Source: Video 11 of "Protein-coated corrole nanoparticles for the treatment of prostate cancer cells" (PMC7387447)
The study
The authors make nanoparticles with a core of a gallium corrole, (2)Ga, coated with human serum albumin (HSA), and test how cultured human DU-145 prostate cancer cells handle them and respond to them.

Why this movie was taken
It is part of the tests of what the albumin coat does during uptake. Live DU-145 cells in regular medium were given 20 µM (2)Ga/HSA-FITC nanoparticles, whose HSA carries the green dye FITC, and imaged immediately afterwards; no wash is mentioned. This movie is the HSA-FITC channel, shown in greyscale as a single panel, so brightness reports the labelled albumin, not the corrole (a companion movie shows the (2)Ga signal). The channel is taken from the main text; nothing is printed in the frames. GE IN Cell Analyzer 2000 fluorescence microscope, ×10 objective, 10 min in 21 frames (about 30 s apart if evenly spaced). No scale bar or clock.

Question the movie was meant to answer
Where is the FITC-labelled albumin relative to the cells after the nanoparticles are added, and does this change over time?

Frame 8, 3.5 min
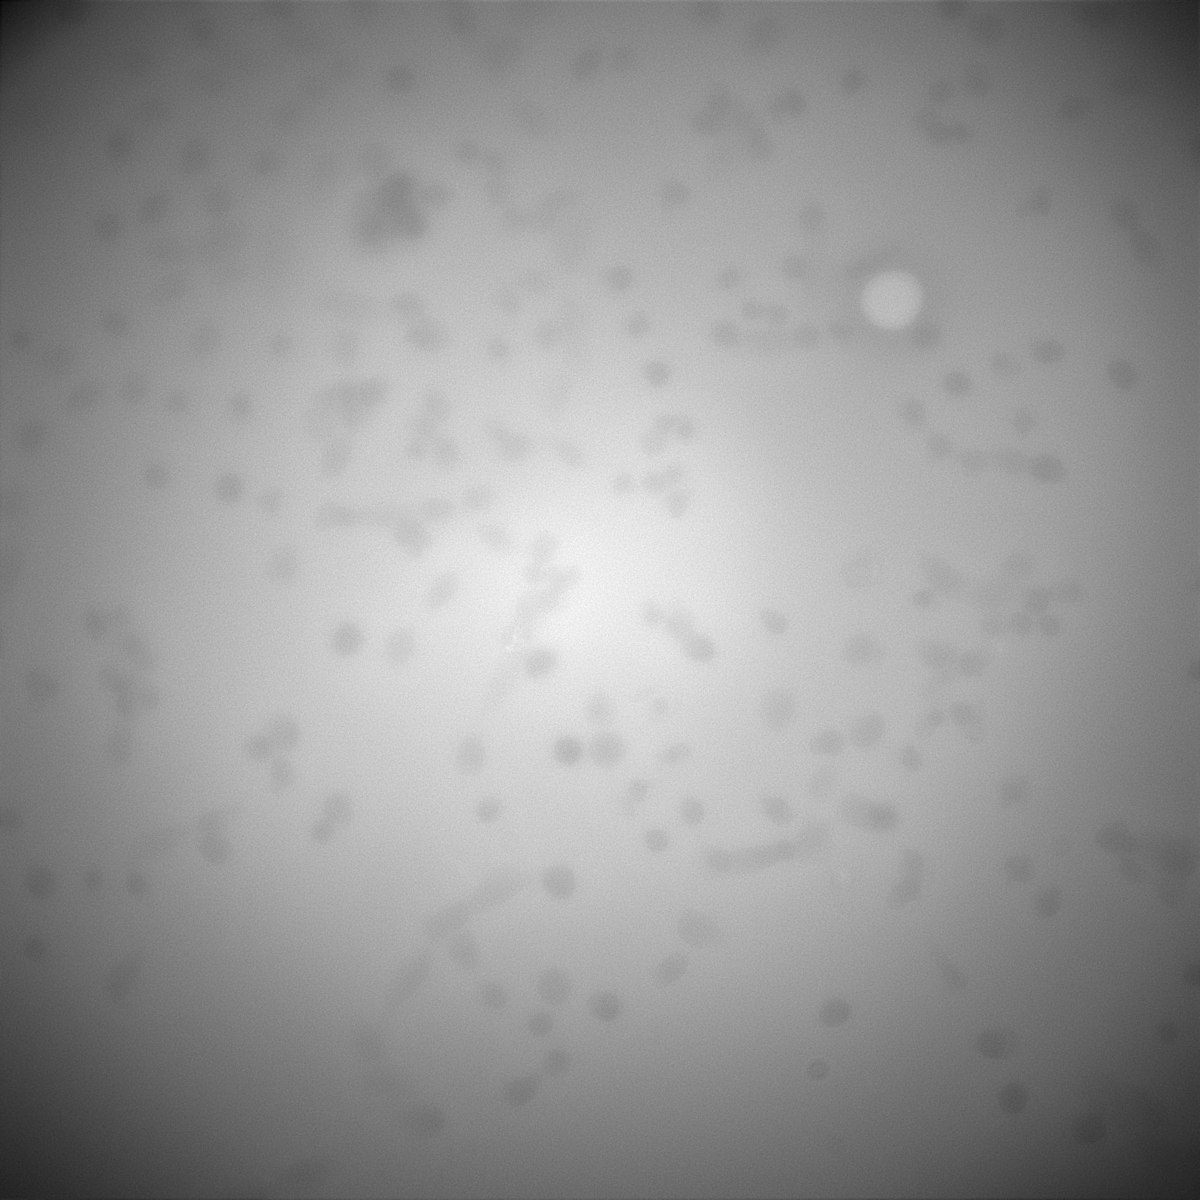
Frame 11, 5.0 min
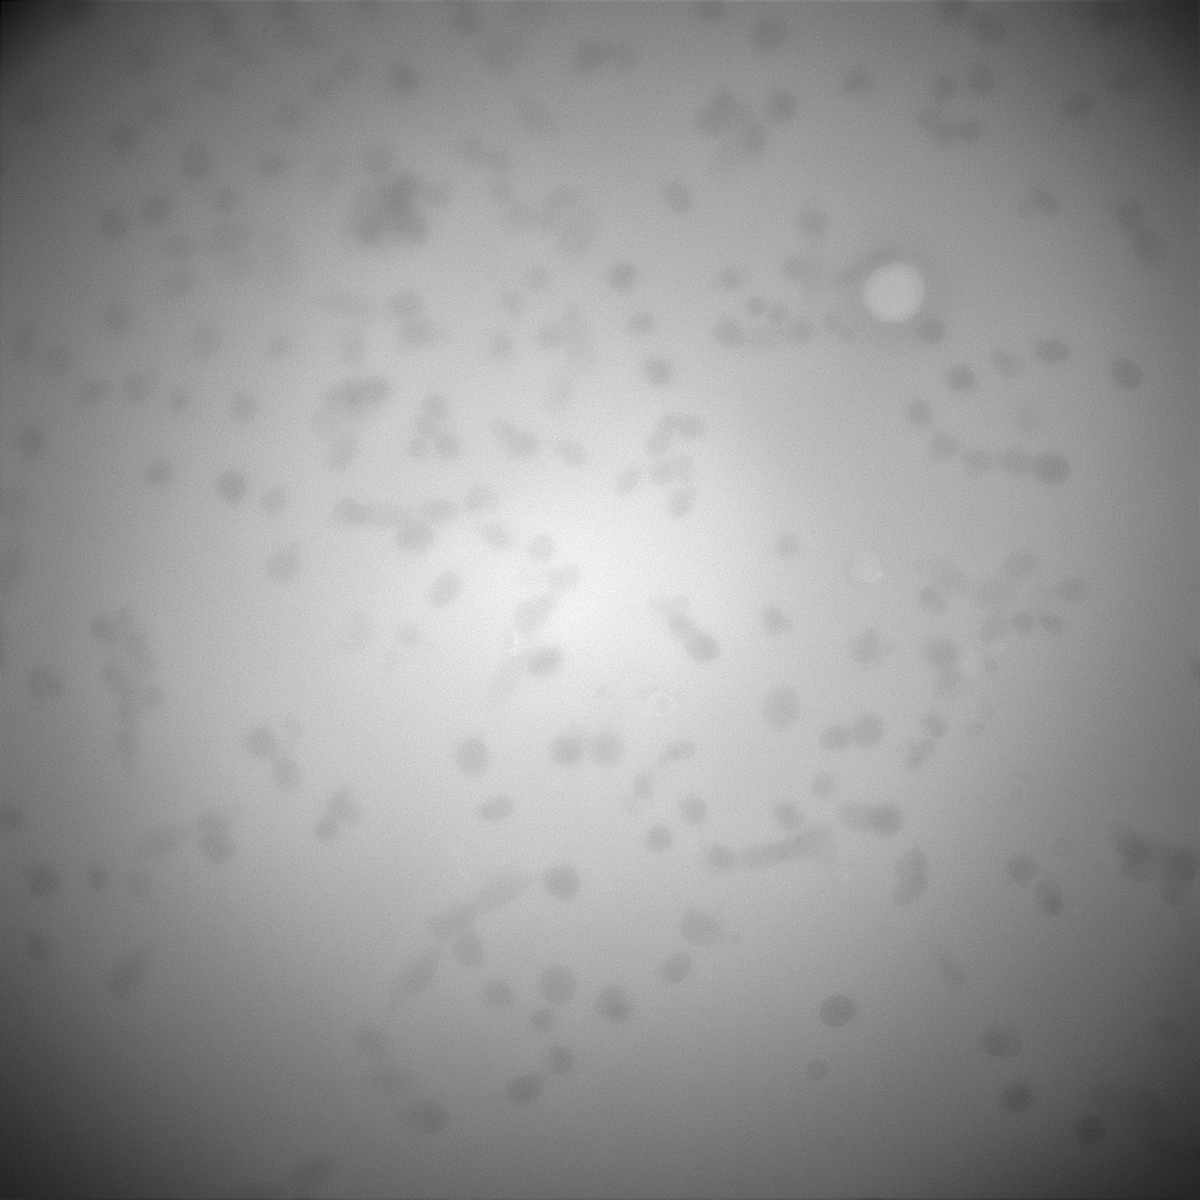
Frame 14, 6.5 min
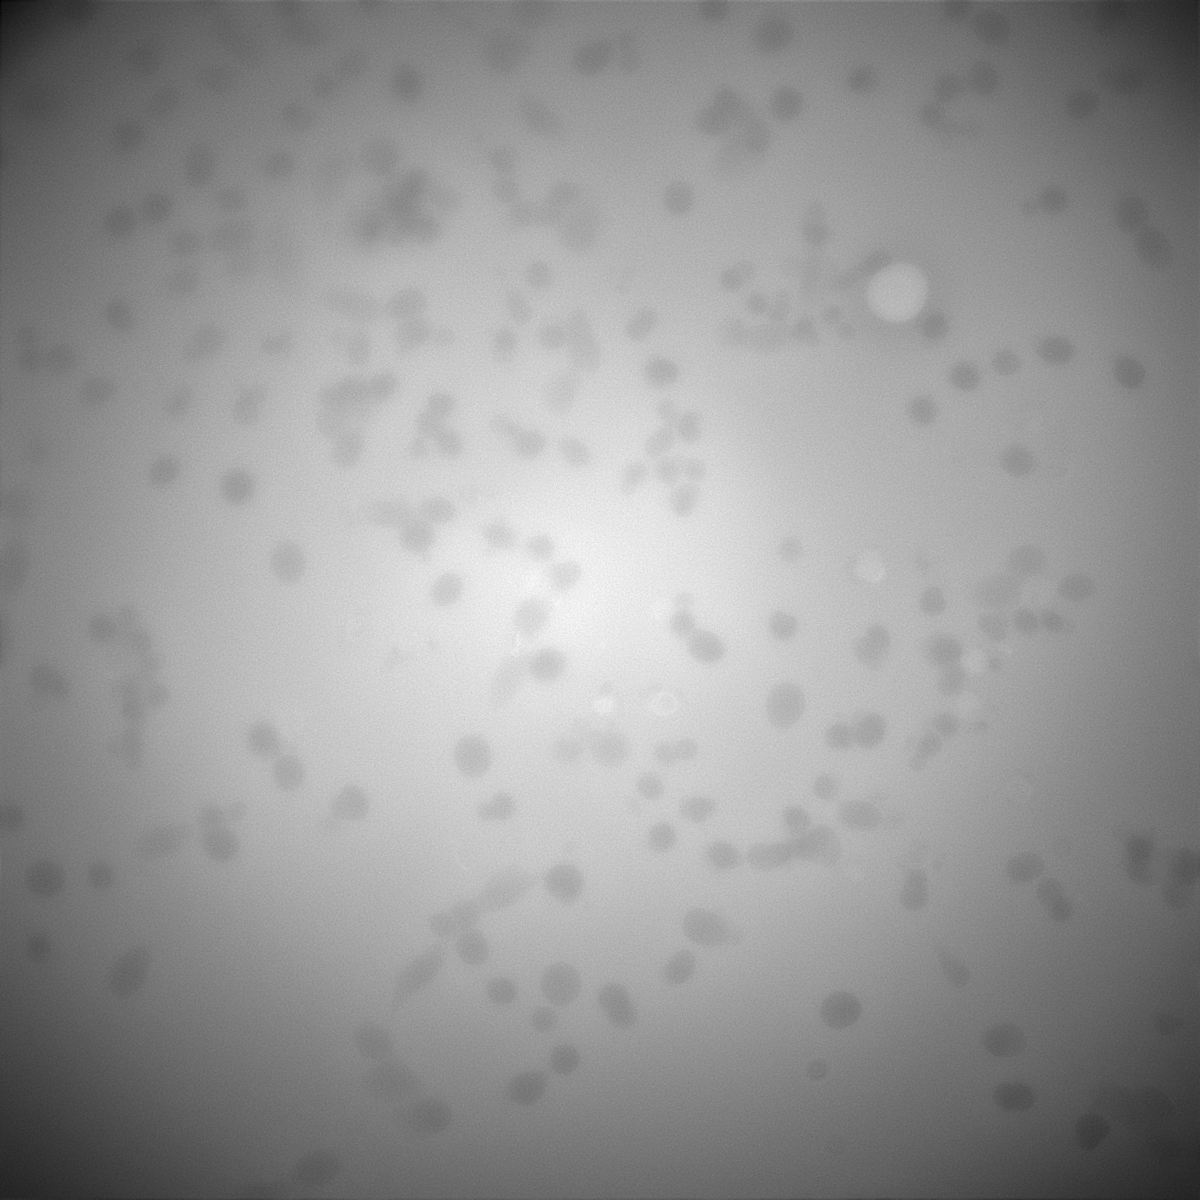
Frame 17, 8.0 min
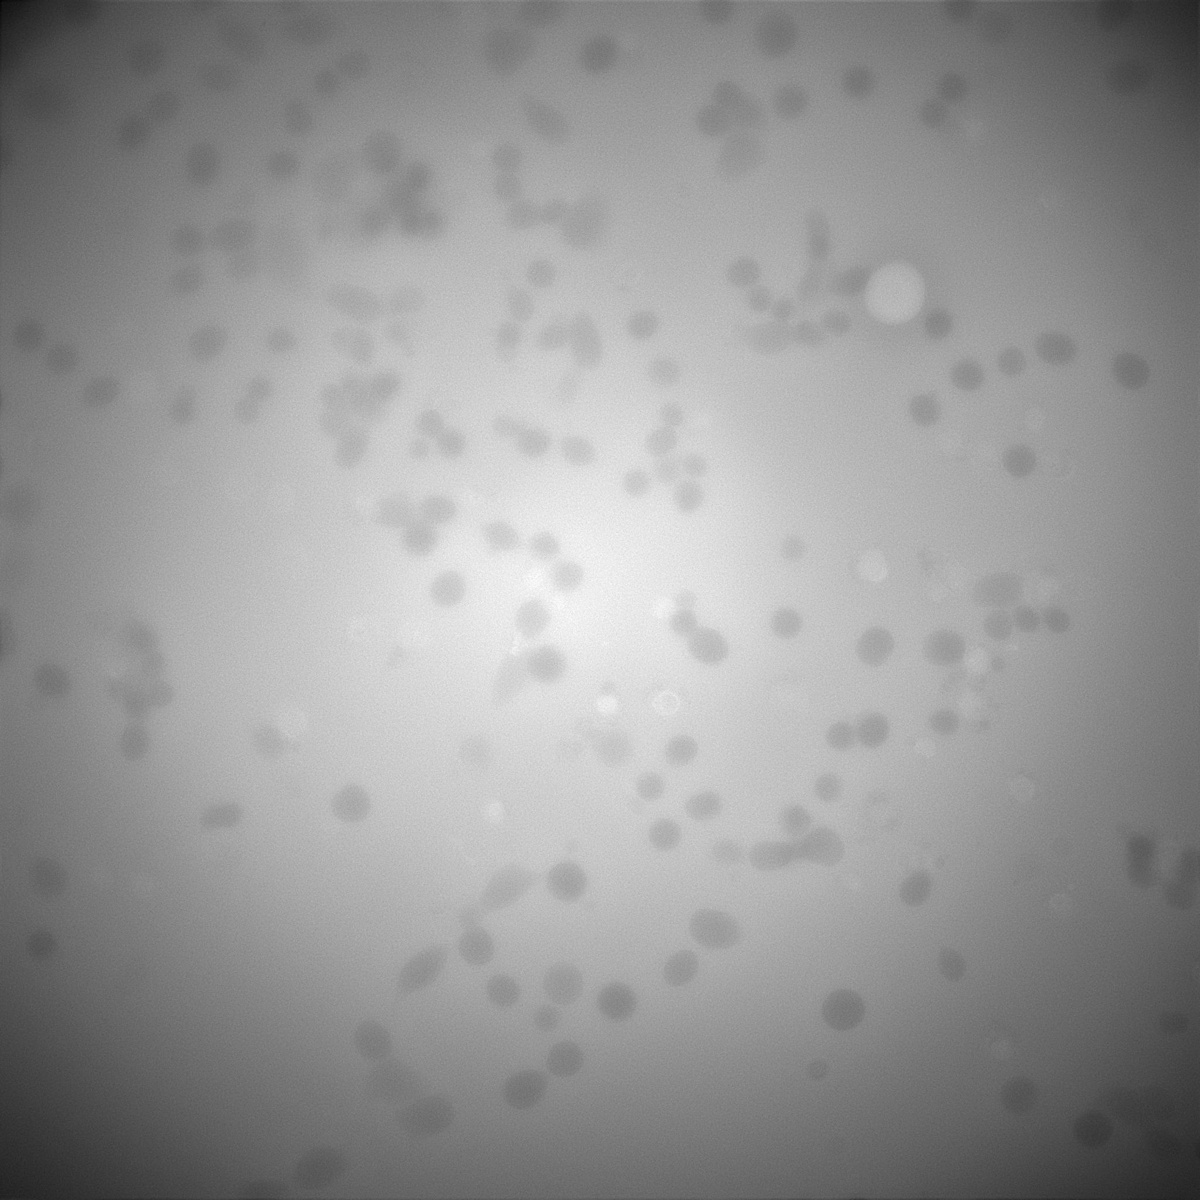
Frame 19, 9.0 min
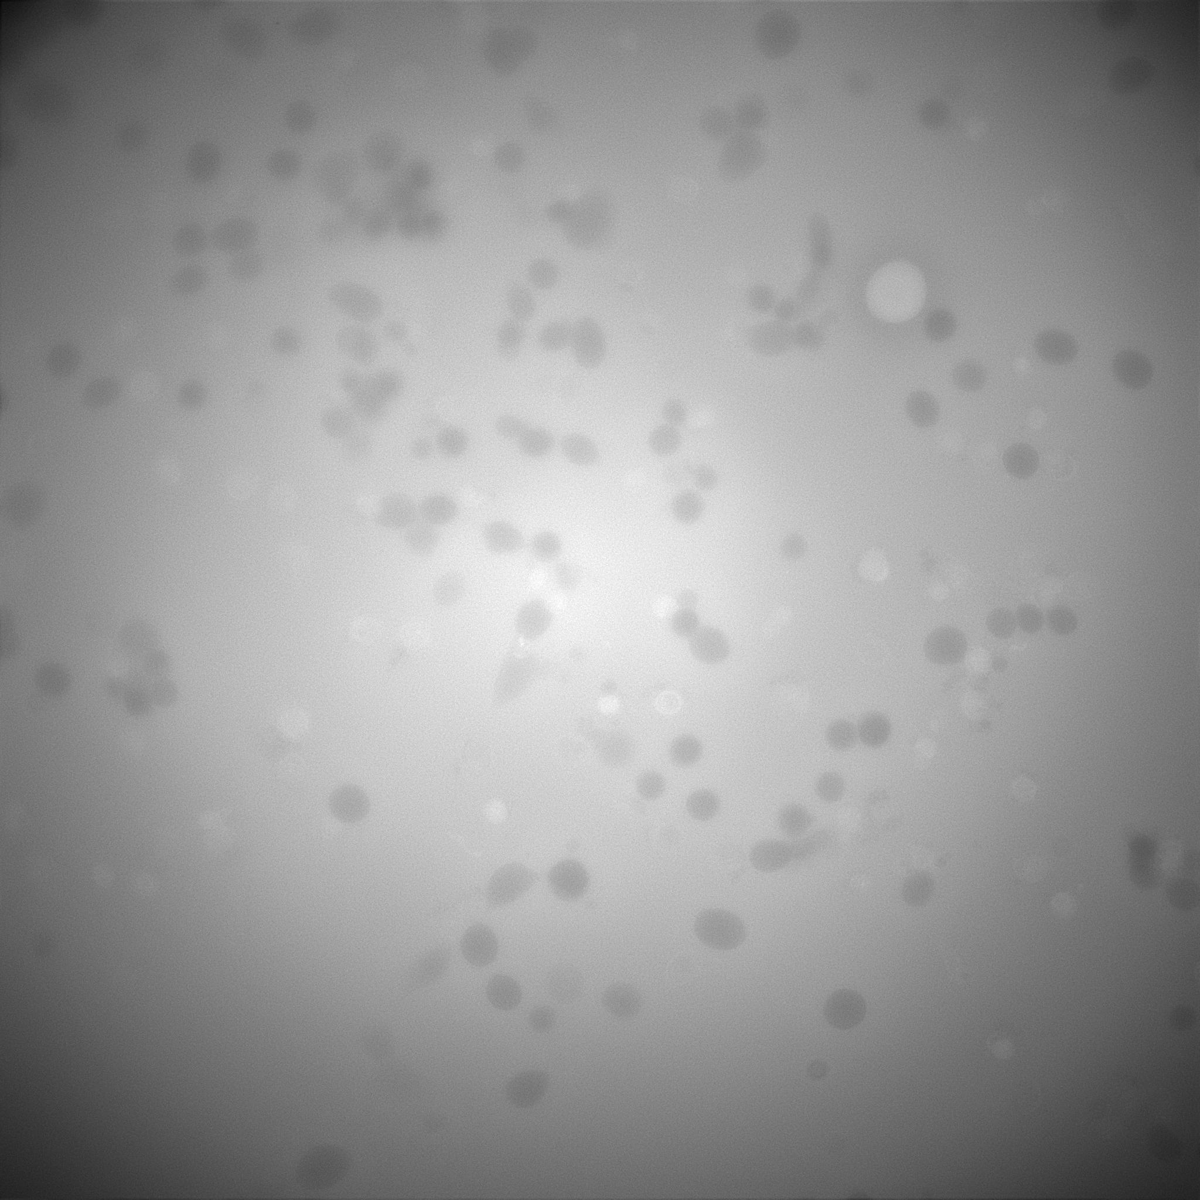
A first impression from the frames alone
Cells enlarge and darken while still sealed, before their barrier fails. Outlines of dark round cells grow by about 25% between 3.5 and 6.5 min and about 40% by 8.0 min, by the earlier measurements, and their shadows deepen without sharper edges. Rounding alone should shrink the outline. A sealed cell that displaces more medium is probably gaining volume, which implies that ions and water cross the membrane before a protein can. Small-lesion or ion-pump failure followed by osmotic rupture is an inference; necrotic swelling is known in other systems.

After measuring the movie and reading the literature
Drug-treated cancer cells swell before they leak
In this movie, all 33 measured prostate cancer cells that were still keeping albumin out came to push aside more of the medium, typically twice as much after eight minutes with the nanoparticles, and 25 of them then let the protein in, which is best explained by swelling before the membrane fails.

Three tests this claim needs could not be run: a confocal volume stack, an albumin-only control and an inert marker in the sample. The one control tried, cell area in the Fluo-8 movies, rested on three treated and two control cells and showed no difference at the end. What follows is therefore strong for growth of the excluded volume in this field, weaker for true swelling, and silent on its cause.

Outlines alone are unsafe, because focus and stage jump after frame 1 and many cells round up. I summed the missing light over each cell, which should follow excluded volume and change little with blur (inference). All 33 isolated cells still sealed at 8 min had gained by 6.5 min. The median was 1.7-fold over 3.5 min, and 2.2-fold by 8 min, whatever the aperture. The 19 already compact cells behaved alike and grew 1.29- and 1.49-fold in area. The reader's 25% and 40% thus fit area; diameter grew 10-15%. Twenty-five of the 33 then leaked, all after at least a 1.87-fold gain, though choosing cells sealed at 8 min favours this. In a less selected sample about 112 of 123 exceeded 1.3-fold at some time.

Independent support comes from one other field, the confocal movie. One sharply focused cell grew from about 2,600 to 4,700 pixels while staying black to albumin, and its membrane stood off from its organelles. A second supports this; three were focus-limited. A neighbour that filled with albumin seemed to grow little first.

Other results count against a simple reading. Five of nine cells leaking before about 6.5 min had barely swelled, so there is no single rupture volume. A dense clump darkened 33% from frame 2 to 14, though only 8% from frame 8, so some dye build-up is possible. A camera dust spot drifted 10%. Swelling did not follow corrole signal, by a weak test. Corrole absorption is unlikely as the main cause, because the shadows vanish when cells leak.

The paper reports blebbing, necrosis, calcium rise and late albumin entry; no passage, figure or legend I opened mentions swelling. The nearest opened work shows pyroptotic macrophages swelling before dye entry, and swelling activating NINJ1 in several necroses. What is left as new is the same order in corrole-treated DU-145 cells, seen by albumin exclusion: a new case of a known kind. Ion entry, pump failure, light damage and even dependence on the particles are untested.

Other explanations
1. Rounding or retraction at constant volume. FOR: many cells round up and half-maximum area falls over f2-f8. AGAINST: 19 compact cells double their deficit; larger apertures agree. Sole cause: 0.05.

2. Focus drift. FOR: f1-2 jump; strong confocal focus wander. AGAINST: relative edge sharpness is flat; the membrane-organelle gap appears. Sole cause: 0.05.

3. Labelled albumin mixing down or sedimenting, deepening every shadow. FOR: particles just added; no inert bead; clump core +33% from f2 to f14. AGAINST: clump core only +8% from f8 to f14 against +51% for median cell peak (0.061 to 0.092); cell area grows too; mean brightness constant. Contributing: 0.3; sole cause: 0.05.

4. Corrole inside the cell absorbing FITC light. FOR: (2)Ga enters over the same minutes. AGAINST: the shadow goes when cells leak, although by eye corrole remains; no correlation of swelling with (2)Ga contrast (rho 0.05, p 0.80), but that contrast is only 2-3% and the test is weak. Albumin binding in leaky cells could mask absorption. Main cause: 0.05.

5. Spontaneous or imaging-related swelling not due to the particles. FOR: two HSA-control cells ended at x1.22 area; light exposure in the paired corrole channel; the paper reports phototoxicity. AGAINST: nothing decisive, no usable control. This concerns the cause, not whether cells swell. Light contributing: 0.4.

6. Rupture at one critical volume. AGAINST: fold at failure runs from about 1.1 (early) to over 3 (late), though baseline error broadens this. 0.15.

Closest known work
Nearest opened: PMC6294780 (passages). Pyroptotic macrophages gain volume (up to 50% with LeTx, 30% with FlaTox) before Sytox Green entry, with Ca2+ entry earlier and size-ordered permeability. Same order of events; differs in trigger (gasdermin), cell type and read-out (membrane stain and small dye). Left as new: the same order in corrole-treated DU-145 cells, scored by albumin exclusion, with about two-fold gain.

PMC10657445 (opened passages): swelling (oncosis) activates NINJ1 and membrane permeabilization in several necroses; PEG4000 delays it, PEG400 does not. Same principle and the osmoprotectant test already used; different trigger and cells.

PMC9841519 (opened passages): same group's later gallium corrole particles in DU-145; necrosis/necroptosis, no cell-swelling measurement in passages found.

PMC3513597 (abstract only): oncosis review, Na+ influx and volume increase before rupture.

PMC5989133 (abstract only): fluorescence exclusion for red cell volume.

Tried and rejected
- First background fit failed; replaced in a check.
- Small dark dot as inert sample control: rejected, fixed to the camera; it still drifts up about 10% by f17.
- Dense clump as control: only a loose bound; +8% core f8-f14 but +33% f2-f14 and +28% summed.
- Confocal cells c1, c2 and UR: focus-limited, not used; UL only as support.
- (2)Ga contrast against swelling: none (rho 0.05, p 0.80; rise, rho 0.07, p 0.69); weak test.
- Failure time against starting deficit: rho -0.02, p 0.93; against fold, in late failers: rho 0.30, p 0.14.
- Fluo-8 areas: control x1.22 (n = 2), treated x1.20 (n = 3) at the end; no difference, unreliable.
- Exclusion-volume literature search: nothing closer.
- Early leakage gallery checked by eye, 8 cells.

